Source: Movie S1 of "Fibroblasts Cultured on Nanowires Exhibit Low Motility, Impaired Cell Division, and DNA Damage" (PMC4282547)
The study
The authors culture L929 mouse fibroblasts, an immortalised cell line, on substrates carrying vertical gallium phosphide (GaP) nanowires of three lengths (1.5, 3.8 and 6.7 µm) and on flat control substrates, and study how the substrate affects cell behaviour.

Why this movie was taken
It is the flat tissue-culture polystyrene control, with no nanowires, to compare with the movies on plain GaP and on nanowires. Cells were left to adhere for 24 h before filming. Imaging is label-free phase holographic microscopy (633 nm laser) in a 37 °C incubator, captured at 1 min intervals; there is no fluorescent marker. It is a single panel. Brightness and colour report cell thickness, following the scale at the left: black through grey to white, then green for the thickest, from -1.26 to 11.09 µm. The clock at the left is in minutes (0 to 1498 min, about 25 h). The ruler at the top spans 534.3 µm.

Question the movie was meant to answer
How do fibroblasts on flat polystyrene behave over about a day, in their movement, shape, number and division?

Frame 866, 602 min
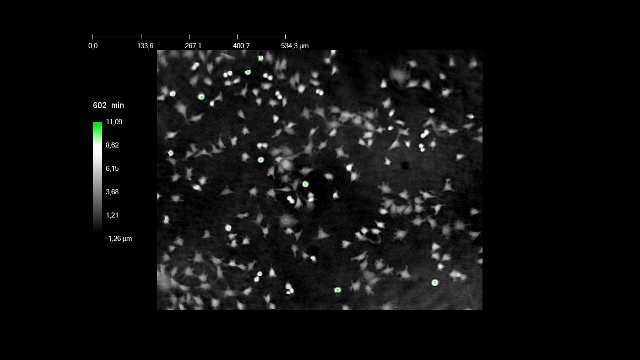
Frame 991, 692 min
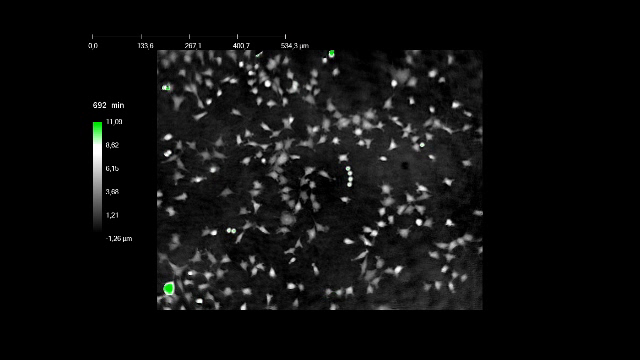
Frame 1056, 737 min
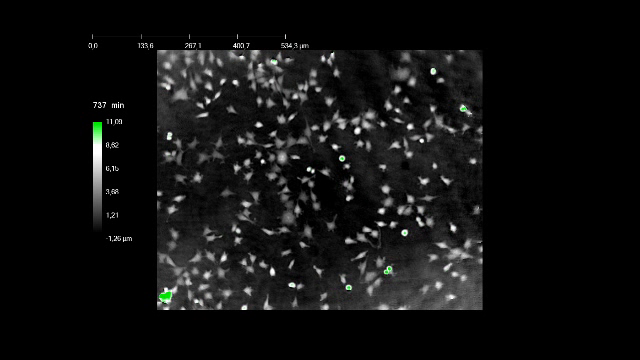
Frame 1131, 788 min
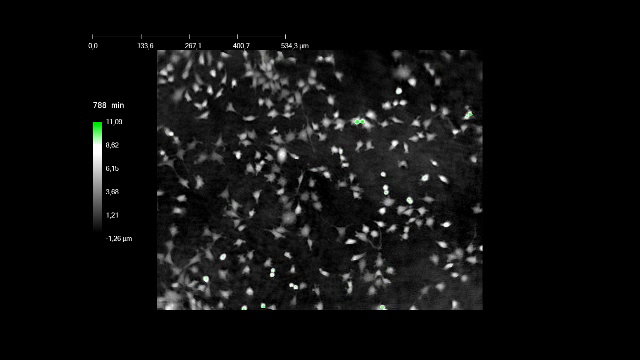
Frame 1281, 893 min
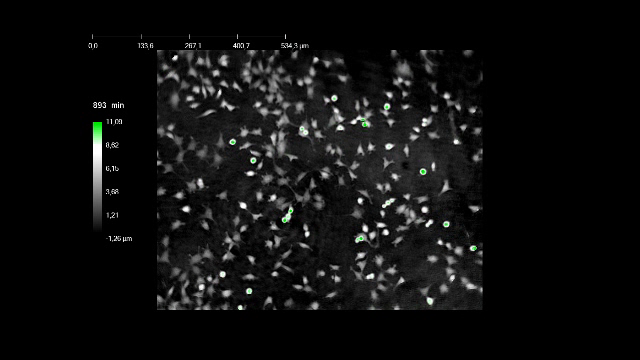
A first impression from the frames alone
A giant cell rounds for about an hour, then respreads with no daughters. Seen: a broad, low body in the corner becomes a very tall, compact body at least 30 µm wide near 680 min. It turns lobed from about 719 min, loses its height near 745-748 min and flattens in the same place with no two bodies visible. Established: cells that leave mitosis without cytokinesis (slippage or failed cleavage) become tetraploid and larger. Inference: this may be a live source of the unusually large cells in this culture. Caution: the same corner shows irregular bright or very tall patches earlier (near 211, 298 and 487 min), so a recurring phase-reconstruction fault at a thick object by the field edge could explain part of it.

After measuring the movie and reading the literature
Giant control cell rounds; failed division unproven
On ordinary culture plastic, one fibroblast nearly five times the volume of a normal rounded cell balled up for about an hour and flattened again, possibly after a failed division, but image faults and neighbouring cells at the picture edge mean that a small daughter cannot be ruled out.

In the lower left corner of the polystyrene control, one giant cell rounds up and flattens again. That much is real. That it left no daughters is not shown.

The cell is broad and low from the first frame. Between 679 and 682 min its footprint shrinks from 1489 to 1151 µm² at an unchanged nominal volume of about 8300 µm³. A real contraction does this; a phase-wrap error would have changed the volume. Normal rounded cells have a median of 1774 µm³, so this one is nearly five times larger. It stays above the colour limit for about 64 min and is then a broad dome.

The lobes between 718 and 743 min, when a furrow would form, cannot be read: a saturated band runs to the field edge, black notches appear and the nominal volume more than doubles and halves. The earlier bright patches in this corner are mostly ordinary small cells dividing there.

The test for a single body went against the reading. After flattening, the spot has two or more height peaks in 13 of 13 frames, as have the three giants of this movie that did split; before rounding it had one in 4 of 4. A map of the peaks shows one dominant dome, an arm towards a neighbour, and a lower-left lump where small cells lay before. Neighbours can account for the extra peaks, but an unequal daughter cannot be excluded. The volume afterwards is about 3000 µm³ higher, so other cells are merged in the mask.

Of four giants followed here, three split, one unequally. The focal time course resembles that of the third giant, about 55 min, so I infer a mitosis. Failed or reversed cleavage remains the best single explanation at about 45%; an unequal or hidden division is close behind at about 35%. Slippage after a long arrest is unlikely, since rounding was not prolonged. Nuclei, chromosomes and ploidy were not seen. The event cannot be called the source of the giants, because this cell was already giant.

The source paper describes rounding, aborted division and spreading as one very large cell for long nanowires (Fig 4b and Movie S6). For polystyrene it reports normal division and 0.1% multinuclear cells. I found no clear repeat on the other flat substrate (S2), though my automatic search also missed the three smaller giants. Failed division and later mitoses of polyploid cells are well described elsewhere. What is left as new is one possible, edge-located example on flat plastic, of little weight alone.

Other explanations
1. Unequal or overlapping division, with a daughter at lower left or off the field: about 35%. For: peak at (160-165, 300); G2 divided unequally; 3 of 3 other giants split. Against: neighbours lay there before, and the dominant dome remains large.
2. Slippage without cleavage: about 10%. Against: rounding was not prolonged; the paper's normal division takes about 90 min from first retraction.
3. Non-mitotic contraction or partial detachment: about 7%. For: no chromosome marker, drift of tens of µm. Against: the time course matches dividing giants, and it spreads again.
4. Pure reconstruction fault or stacked cells: about 3%. Explains the lobes at 718-743 min, not the gradual thickening and contraction before.

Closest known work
Nearest: PMC4282547 (source, opened): same cells, instrument and sequence on long nanowires (Fig 4b, S6). Left as new: one possible, unproven live example on the flat control, where the paper gives only a 0.1% fixed-cell count.
PMC4686997 (passages opened): same group; multinuclear cells counted on nanowires, flat GaP and polystyrene, fewer on polystyrene; no such live event in the passages read.
PMC6721694 (passages opened): live slippage, cytokinesis failure and fusion, with later divisions of the polyploid cells; heated human cancer cells.
PMC9560164 (passages opened): tracked A549; multipolar divisions also occur in controls; different line.
PMC4160194 (opened; keyword search gave no match): L929 phase volume after cell cycle arrest.
PMC3208627 and PMC9957731 (search abstracts only): tetraploid and giant-cell mitoses.

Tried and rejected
- Single-body test: went against the clean reading; partly explained by neighbours.
- My earlier view, from contrast-stretched crops, that there was 'one dome and no pair': withdrawn as too strong.
- Earlier corner patches as the same fault: rejected.
- Wrap-sized jump at onset: not seen.
- Volume conservation over the whole event: not testable (clipping, fault, merged neighbours).
- Early-frame volumes of the giant: mask merged with background; black-pixel counts did not track the fault.
- 'FOCAL' row in a check: wrong object, not used. First S2 search: useless, because its scale clips at 5.25 µm.
- The automatic giant search caught only the focal cell in S1 and missed G2-G4, so absence in S3 is weak evidence.

